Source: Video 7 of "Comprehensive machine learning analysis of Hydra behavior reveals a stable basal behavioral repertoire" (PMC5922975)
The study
The authors film Hydra polyps, small freshwater cnidarians with a very deformable body, and develop a computer-vision and machine-learning method to recognise and measure their behaviors. People also labelled the video frames by eye.

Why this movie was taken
It is one of a set of example movies, each illustrating one behavior type from the manual labelling. It shows a single polyp (Hydra vulgaris, AEP strain, according to the methods). The methods describe animals free to move in a 3.5 cm plastic petri dish under a widefield dissecting microscope, lit from the side so that the animal looks bright on a dark background. There is no fluorescent reporter; brightness is not a measure of cell activity. No treatment is stated for this movie. Single panel. Recorded at 5 Hz and played 20 times faster than real time; the printed clock runs from 0.0 to 559.2 s. No scale bar.

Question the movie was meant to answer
How do the body column and tentacles change in shape, posture and position over time, and does the animal's place of attachment change?

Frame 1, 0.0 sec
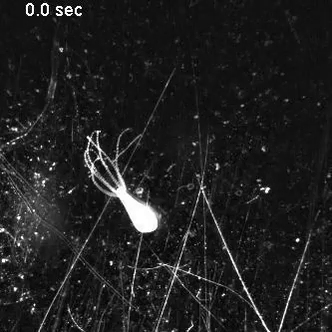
A Hydra polyp is a two-layered tube: a head with a mouth ringed by tentacles at one end, a hollow body column, and a basal disc that sticks to surfaces by secreted adhesive at the other. From other work, the epithelial cells are themselves the muscle. Ectodermal cells carry mainly longitudinal contractile processes that shorten the column, while endodermal cells carry circular ones that narrow and lengthen it. Both work against the elastic mesoglea between the layers and the fluid in the gut, coordinated by diffuse nerve nets. Contracting one side bends the body, and releasing the foot lets the animal relocate. The movie tests how these shape changes combine, and whether the attachment point moves.

At the start, the polyp holds its column short and pear-shaped, tapering toward the head and swollen at the aboral end, which suggests partial contraction, although foreshortening could contribute. Its six or so tentacles, by contrast, are relaxed into long, thin, curved strands extending forward from the head; their beaded look fits batteries of stinging cells. The foot presumably lies at or beneath the swollen end, but its contact with the dish is not resolved. The straight line crossing the tentacles is probably a dish scratch, not a tentacle.

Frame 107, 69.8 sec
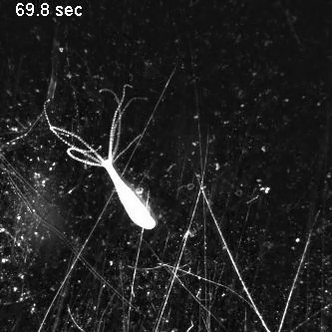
The polyp is slowly elongating. Over about 70 s its column lengthens by roughly half and slims from pear to club, while the aboral end barely shifts. This steady, one-way extension looks like active or elastic re-lengthening, probably relaxation of ectodermal longitudinal processes with endodermal circular contraction squeezing gut fluid toward the head. In other work, elongation accompanies firing of the RP1 nerve circuit, which lies in the ectoderm (PMC7452734); no nerve activity can be seen here. Tilting toward the dish plane could add to the apparent length, but the narrowing argues for a real shape change. The nearly fixed aboral end suggests the foot is still holding, so the head advances without relocation.

Several tentacles also lengthen and separate into two groups, widening the area they can sample. One folds into a loop as the head moves forward past its almost stationary tip, which may be stuck to the dish. The short straight branch near the scratch stays fixed too, so it may be another mark or a pinned tentacle, making the tentacle count uncertain.

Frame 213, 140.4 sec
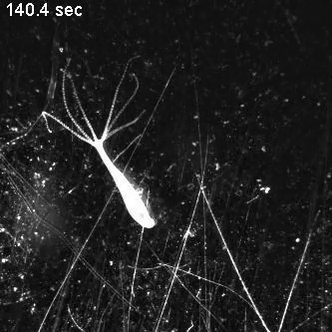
The polyp keeps elongating from a fixed base. Its column gains about another quarter in length, mostly by drawing out a slim neck behind the head, while the aboral end stays put. The foot therefore still appears to hold, and endodermal circular contraction with ectodermal relaxation remains the likely drive. No sudden shortening interrupts the extension.

The tentacles move more independently, probably through local contraction and relaxation of their own epitheliomuscular cells. The looped tentacle first draws into a short, thick fold, then opens by about 106 s and reaches out as a long arc, so its tip was not durably stuck. A tentacle on that side, probably the same one, then kinks sharply, and the bend barely moves from about 128 s; it may be touching the dish. The others sweep apart into a wider fan, extending their reach.

The short branch stayed in place as the head passed it, so it is a dish mark; six tentacles are now visible.

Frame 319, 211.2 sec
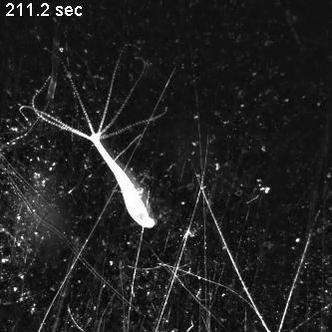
The polyp is nearing the end of its extension. Its column gains only about another 5% in length, mainly in the neck, after roughly a half and then a quarter in the two earlier intervals. The epithelial muscle layers are probably close to balancing the elastic resistance of the mesoglea, though tilt could hide some length change. The aboral end stays put and the column holds its direction, so there is no sign of foot release.

Activity now lies mostly in the tentacles. The kinked tentacle stays bent until about 152 s, then folds back, curls into a hook by 175 s and reopens farther out. Its bend was therefore not durably anchored, and uneven contraction along its length is likelier. Its neighbour swings over until the two overlap at their bases, then partly separates; adhesion between them cannot be judged. On the opposite side, the shortest tentacle extends by about 40% and others straighten, widening the fan. This asynchrony suggests local control, and the longer reach would improve prey interception, although no capture is seen.

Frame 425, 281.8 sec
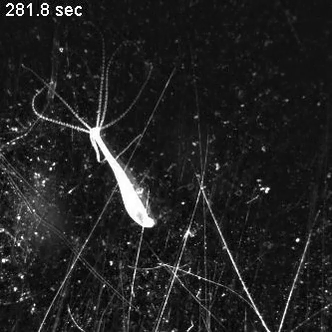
The polyp stays anchored while it reorganises its tentacle crown, mainly after about 247 s. Its column is nearly steady at first, then gains another 5% or so, mostly after 258 s, so the extension slowed but had not ended. The aboral end holds its place and the column barely turns, so there is still no sign of relocation.

The hooked tentacle uncurls by 223 s, which again fits local, reversible contraction. Later the tentacle on the opposite side shortens by 258 s, probably by contracting its ectodermal longitudinal processes, and then crosses the neck. At about 265 s its base already loops out on the far side while its tip still shows on the original side, and by 267 s the whole short, thick tentacle lies folded back along the neck there. The other tentacle bases shift round at the same time, so the head probably twists a little about the body axis and carries the shortened tentacle with it. By 282 s its tip bends against or over the column. The other five stay long, so contraction is confined to one tentacle. It points away from the mouth and no prey is visible, giving no evidence of feeding.

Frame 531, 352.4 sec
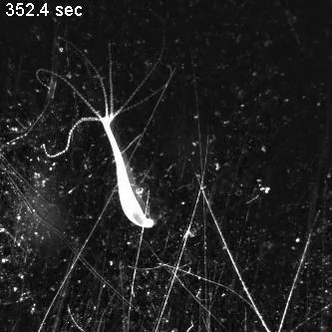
The polyp now begins to bend its column while the foot holds. The head swings sideways by 306 s, pauses, drifts slightly back by 340 s, then advances again by 352 s. The column's overall direction turns by roughly 8° and it gains about another 5% in length, mostly in the last 12 s. The aboral end stays in place and the column curves above it, so this is bending, not relocation. Unequal longitudinal tension between the column's two sides is the probable cause.

The folded tentacle re-extends along the column as a growing arc until about 319 s, then swings free abruptly within about 4 s and takes an S-shape by about 329 s. Its earlier shortening was therefore reversible; the sudden swing could mean its tip was lightly caught against the column and slipped off. From 330 s the tip stays almost still while its base follows the head, suggesting light contact with the dish, although compensating movement is possible. All six tentacles are long again, restoring a wide sampling fan with no visible capture.

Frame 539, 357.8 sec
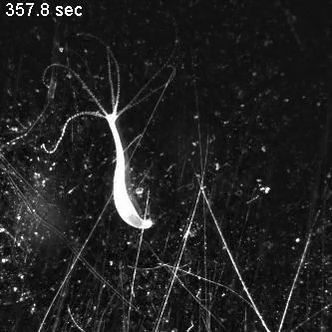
The polyp sharpens its bend into a shallow S while the foot still holds. Its head drifts steadily toward the foot's side, and mainly between 355 and 356 s the lower column bows the opposite way. The small knob at the aboral end, probably the basal disc on its short stalk, barely moves, so this is bending rather than relocation. Opposite curvatures above and below suggest that longitudinal tension differs locally along the column, although a passive sag of the lower column is possible. Head-to-foot distance hardly changes, ruling out a whole-body contraction.

The arched tentacle crosses its straight neighbour: their bases overlap at about 355 s, and it emerges on the far side by 358 s. Independent swinging, or a slight crown twist, could do this. The S-shaped tentacle is drawn straighter as the head moves, yet its tip stays nearly still, strengthening the case for light contact with the dish.

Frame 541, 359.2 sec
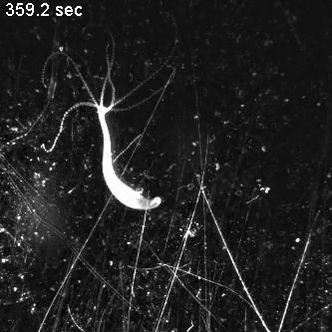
The polyp has released its foot, the first change in attachment in this movie. In 1.4 s the aboral knob shifts by nearly a fifth of the column's length relative to the fixed dish marks and swings up toward the head side. It now shows a ringed end, probably the basal disc turned partly off the dish. The lower-column bowing I read as bending with the foot held may therefore have been early strain or loosening before release.

The head also advances, so the column travels as a whole while its lower part curls into a hook. Head-to-foot distance falls only slightly, so this is not a full contraction. Stored elastic tension plus one-sided ectodermal contraction probably moves the freed end, although water drift could add.

Several tentacle tips, including the S-shaped tentacle's, stay nearly still while their bases move. In other work, Hydra hold on with tentacles when the foot lets go; that is plausible here, but drag on the long tentacles could look similar.

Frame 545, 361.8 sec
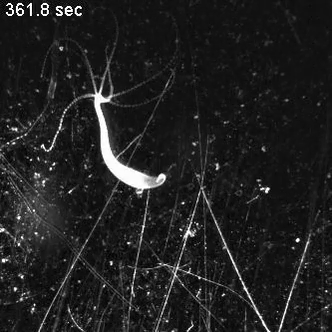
The freed polyp keeps travelling, with no sign yet that the foot has reattached. Over 2.6 s its aboral end covers nearly another fifth of the column's length, more slowly than at release, and the head advances about half as far. The lower column therefore swings outward, deepening the bend into a J. Head-to-foot distance falls only about 4%, so this is not a whole-body contraction. Stored elastic tension and one-sided ectodermal contraction remain the likely drive, though water drift may contribute. The lower column sweeps across a stationary particle on the dish, which emerges on its other side, confirming real displacement.

The basal disc stays curled up, and the dimmer peduncle beside it is now clearer.

The S-shaped tentacle's tip and some others still barely move, but the arched tentacle's tip follows the head. One tentacle bows behind the advancing head rather than pulling taut, which favours drag there; tentacle anchoring remains possible elsewhere.

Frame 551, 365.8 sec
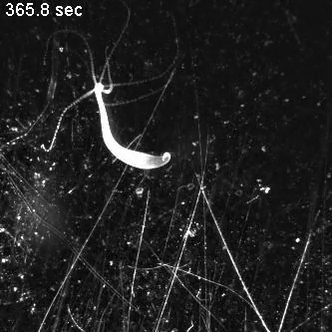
The polyp is still travelling detached, and its lower column keeps swinging outward, opening the J into a broad L. The aboral end moves almost another fifth of the column's length in 4 s. It moves fastest up to about 363 s and then more slowly, while the head advances less than half as far. Head-to-foot distance drops only about 5% and the column stays slender, so most of this is bending plus displacement rather than contraction. Slowing fits stored elastic tension running down against water drag, with one-sided ectodermal contraction possibly sustaining the bend. The basal disc remains curled, with no sign of regrip.

The S-shaped tentacle straightens as its base moves away from its nearly motionless, hooked tip. It is being drawn out, so it is probably not hauling the head forward, though its tip may be holding. The arched tentacle again moves with the head, while the lower trailing tentacle lags and now crosses the neck. Unequal behavior among tentacles argues against simple uniform drift.

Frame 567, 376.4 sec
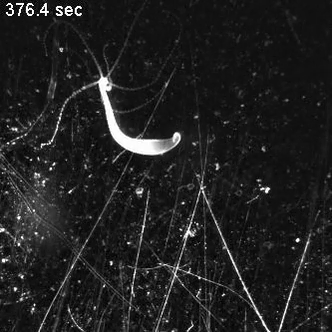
The polyp is still detached, and its travel is intermittent rather than simply dying away. The aboral end drifts until about 369 s, almost pauses until about 374 s, then resumes. It covers well over a third of the interval's displacement in the last 1.2 s. This late acceleration weakens my earlier idea that stored elastic tension is just running down. Renewed one-sided ectodermal contraction is likelier, though a pulse of water movement could contribute. The lower column now tilts up toward the head side, tightening the bend. Head-to-foot distance falls only about 5% and the column stays slender, so bending still dominates over shortening. The basal disc remains curled and moves freely, with no regrip.

The previously S-shaped tentacle keeps its tip almost in place, but its hook opens and its shaft arches as the head moves. Its tip may still touch the dish, yet a slack shaft is unlikely to be pulling the polyp. Two long tentacles on the other side bow increasingly behind the head, consistent with drag.

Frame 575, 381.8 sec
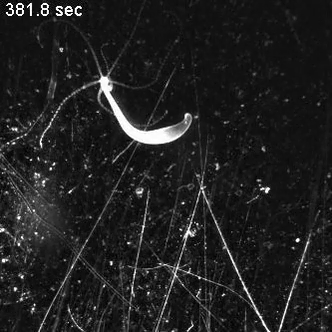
The polyp is now pivoting about its head. Over 5.4 s the head hardly moves while the freed aboral end swings another fifth of the column's length, fastest in the first 1.4 s and then steadily. Head-to-foot distance changes by only about 2% and the column stays slender, so the bent body turns roughly 14° largely as a unit, with little shortening. A stationary head beside a sweeping foot argues against uniform drift and strengthens the case for a hold at the oral end. In other work, somersaulting Hydra grip with their tentacles while the foot swings over. Here, drag on the tentacle crown could also steady the head, and one-sided ectodermal contraction probably maintains the bend.

The previously S-shaped tentacle keeps its tip in place as its distal kink smooths out, consistent with contact but not proving adhesion. The trailing tentacle now loops out beyond the neck and crosses the column, its base probably carried round as the head turns. The basal disc partly uncurls but still travels freely, with no regrip.

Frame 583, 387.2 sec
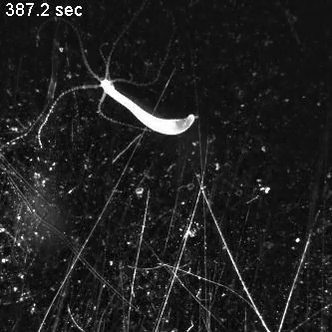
The polyp has stopped pivoting and is now straightening its bent column while both ends stay nearly in place. The aboral end, which was sweeping freely, barely moves and the posture hardly changes until about 384 s. The middle of the column then swings inward, mostly by 387 s, turning the broad L into a shallow curve with the remaining bend near the foot. Head-to-foot distance is almost unchanged, so the path along the body has shortened by roughly 15–20%, and the neck looks thicker. This is the first clear shortening since release, probably from ectodermal longitudinal contraction stronger on the outer side of the bend, though tilt could exaggerate it.

A stalled foot during shortening hints at renewed contact, but the basal disc is still curled, so regrip is unproven. The outer tentacle tips also stay put while their bases bend as the head shifts slightly footward, consistent with tip contact or drag. The trailing tentacle lags behind as the column moves across it.

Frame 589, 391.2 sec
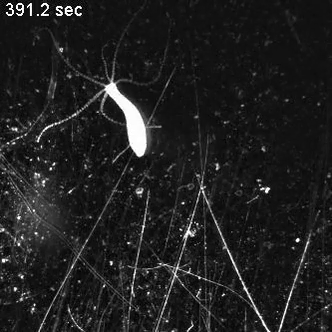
The polyp contracts and whips its free aboral end around the head. Little changes until about 388.4 s. The foot then travels most of its path in 1.4 s and slows by 391 s, covering about 70% of the starting head-to-foot distance while the head shifts only slightly. The body axis turns roughly 45°, and the column thickens and shortens by about 30% along its length, although tilt may exaggerate this. The lower column's bend also reverses, so the formerly outer side is now concave. This supports stronger ectodermal longitudinal contraction on that side, with gut fluid swelling the shortened column.

The stalled foot I took as possible regrip was not durably attached; a weak hold breaking could explain the sudden sweep. The basal disc is no longer distinguishable, and renewed attachment is not shown.

The outer tentacles straighten while their tips stay nearly in place, strengthening the case for tentacles bracing the head, though drag could contribute. The column sweeps across the trailing tentacle, whose end now emerges on the other side.

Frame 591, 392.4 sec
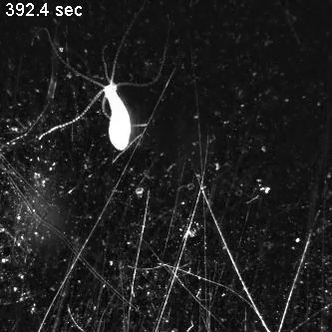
The polyp is still contracting, and its free aboral end is sweeping again after slowing near 391 s. In 1.2 s the foot travels about a quarter of the head-to-foot distance while the head barely shifts, turning the body axis roughly 12° further in the same direction. Head-to-foot distance falls by about 17%, and the lower column widens by roughly a tenth into a blunt club. That is about the widening expected if tissue and gut fluid keep their volume, which favors real shortening, probably by ectodermal longitudinal processes, although tilt toward or away from the dish could add to it. The basal disc is not distinguishable and shows no regrip.

Most outer tentacle tips hold their places while the shafts straighten or bend near the head, again consistent with the crown bracing the turn, or with drag. The trailing tentacle behaves differently: its exposed tip moves along with the column, so it is probably caught against or under the body rather than fixed to the dish.

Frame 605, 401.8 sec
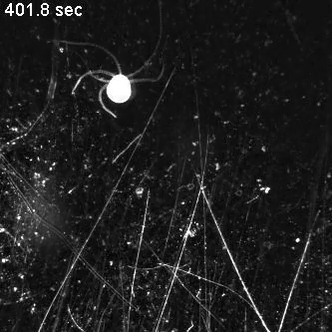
The polyp is contracting into a compact ball and probably tipping its free aboral end out of the dish plane. Its visible length falls by more than half, mostly before about 399 s, as the aboral end closes on the head while the head shifts much less. The body widens until about 396–399 s, then stops widening as its outline rounds up. Ectodermal longitudinal contraction explains the first phase. The final outline looks too small for the earlier volume, so an increasingly end-on view probably adds to the apparent shortening, although loss of gut fluid through the mouth is possible. A foot raised over the crown would fit a somersault, but the basal disc is hidden and no regrip is shown.

The lower outer tentacle shortens by about a third and draws its tip inward, so it is not durably anchored; others bend or shift, weakening the bracing idea. The withdrawing column uncovers the trailing tentacle, now a hook from near the head, supporting that it passed behind or under the body.

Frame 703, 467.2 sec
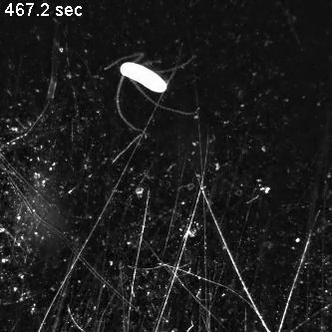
The polyp uncurls from its ball and probably plants its foot at a new site. It stays nearly round until about 416 s, when the crown swings roughly 60° around the ball within about 3 s and several tentacles shorten. One-sided ectodermal contraction could tilt the head this way, although the whole ball may roll. From about 430 s a blunt stub with a dim core pushes out beside the tentacle bases and lengthens, opening the body into a C by 452 s. Tentacles mark one end of the C as the head; the dim shaft and knob at the other are the peduncle and basal disc. The path along the C is more than twice the ball's diameter, so the column is truly re-elongating, probably by ectodermal relaxation with endodermal circular contraction.

The aboral end stops travelling at about 448 s. It then stays within roughly half a disc's width through 467 s, even as the head end is drawn round and under the body between about 453 and 459 s. Holding still against that movement is the first good sign of regrip, although the disc itself is hidden by the bright end of the body after about 457 s.

The C becomes a straight sausage shorter than its own path, with tentacles emerging from beneath on both sides. The column is probably arched over its crown and foot and seen from above, as in a somersault. One tentacle's distal part stays near the same scratch from 456 s, perhaps touching the dish.

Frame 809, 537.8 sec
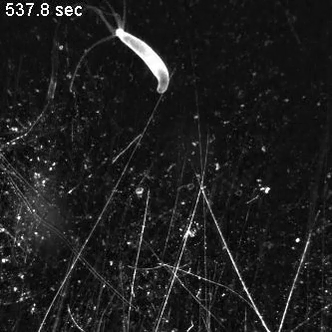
The polyp keeps hold at its new foot site and is now raising its head, the expected last step of a somersault. By 479 s the dim peduncle and knob-like basal disc are distinct again at the end opposite the tentacles, in the spot where the aboral end had already settled. The disc then barely moves through 538 s while the head swings away. Because the body's bending and lengthening do not shift it, renewed attachment by secreted adhesive is the simplest explanation, at a new site given its earlier travel.

The column arches strongly at 479 s, then opens. Head-to-foot distance grows about 40%, mostly by straightening plus some elongation, probably with ectodermal relaxation and endodermal circular contraction.

The tentacles that lay under the body sweep round ahead of the head between 479 and 503 s, so the crown no longer braces it. The tentacle near the scratch leaves by 479 s and was not durably anchored. Some tentacles shorten with curled tips, then the crown spreads into long strands again.

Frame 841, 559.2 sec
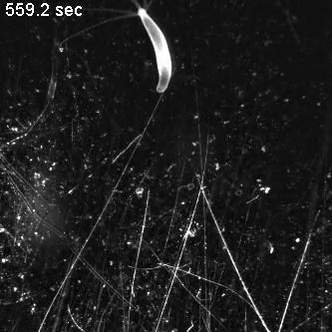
The polyp is now swinging its column round on its new foothold. Its head sweeps roughly 20° around the foot, fastest from about 546 to 551 s, and has almost stopped by 556 s, while the basal disc stays essentially in place. With this end now fixed for about 110 s while the column moves, reattachment looks considerably firmer. The sharp bend near the foot opens into a gentle crescent and head-to-foot distance grows about 10%, mixing straightening with slight elongation. Fading one-sided ectodermal tension, with endodermal circular contraction, probably drives this.

The long arched tentacle's tip travels with the head and its shaft straightens, so it is free and the crown no longer bears the body. Other tentacles spread forward, partly out of view.

Overall, the place of attachment has changed: the foot let go, the body swung around its crown, contracted and re-extended, and the foot held elsewhere. This fits a somersault, although active gripping by the tentacles remains unproven.

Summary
A Hydra moves by setting epithelial muscle against mesoglea and gut fluid. Ectodermal longitudinal processes shorten or bend the column, endodermal circular ones lengthen it, and the basal disc grips. This polyp first stayed anchored, elongating from a pear into a slim column (0–282 s) while its tentacles lengthened and folded independently. It bent with the foot held (282–356 s), then released it between 357.8 and 359.2 s. The freed, hooked column travelled intermittently, then pivoted about a nearly stationary head (376–382 s). It shortened and whipped its foot around (388–392 s), then closed into a ball by about 402 s, probably partly tipped on end. From about 416 s the crown swung around the ball, the peduncle pushed out beside it and the body opened into a C. The foot settled at about 448 s and stayed there while the column arched over its crown (453–472 s), then while the head swung away and the tentacles spread, so it had probably regripped. One-sided ectodermal tension probably drove the bends, but muscle and nerve activity were not visible.

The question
The movie answers this clearly for shape, posture and position, and nearly so for attachment. The column cycled from short to long, bent, balled and long again; the tentacles extended, curled, crossed, shortened and spread anew. The attachment site changed: the foot held until about 358 s (0.0, 352.4 s), was free at 359.2 s (also 365.8 s), and from about 448 to 559.2 s held a site roughly 1.2 pre-release column lengths away, measured against dish scratches. The sequence fits a somersault. It only partly shows the mechanism: tentacle gripping is inferred, the foot is hidden near 402 s and again from about 457 to 472 s, and adhesion can be timed only by when the foot stops moving.

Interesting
1. Several tentacle tips stayed nearly still while the head moved or pivoted (359–392 s), though some later shifted. They may grip temporarily; Hydra tentacles carry four nematocyst types (PMC9589958), but nothing here shows whether any of them holds the dish. Moderate confidence, since drag looks similar. Test with side-view or contact imaging, tracer beads for flow, and non-stick dishes.

2. The freed foot moved in bursts, almost pausing at about 369–374 s and 382–388 s before the whip at 388 s. This could reflect pulsed ectodermal contraction or brief sticking and slipping. The bursts are clear; their cause is uncertain. Test with calcium imaging of ectodermal muscle and neurons, alongside foot-contact imaging.

3. Foot release was complete within about 1.4 s, after minutes of slow extension and opposite bowing of the lower column at 355–356 s. Strain may peel the disc off, or the disc may detach actively; in other work, detachment is thought to be muscular, with disc cells retracting from the rim inward (PMC9589958). Low confidence in either. Test by gently pulling anchored polyps while measuring force, and by imaging disc cells and adhesive residue.

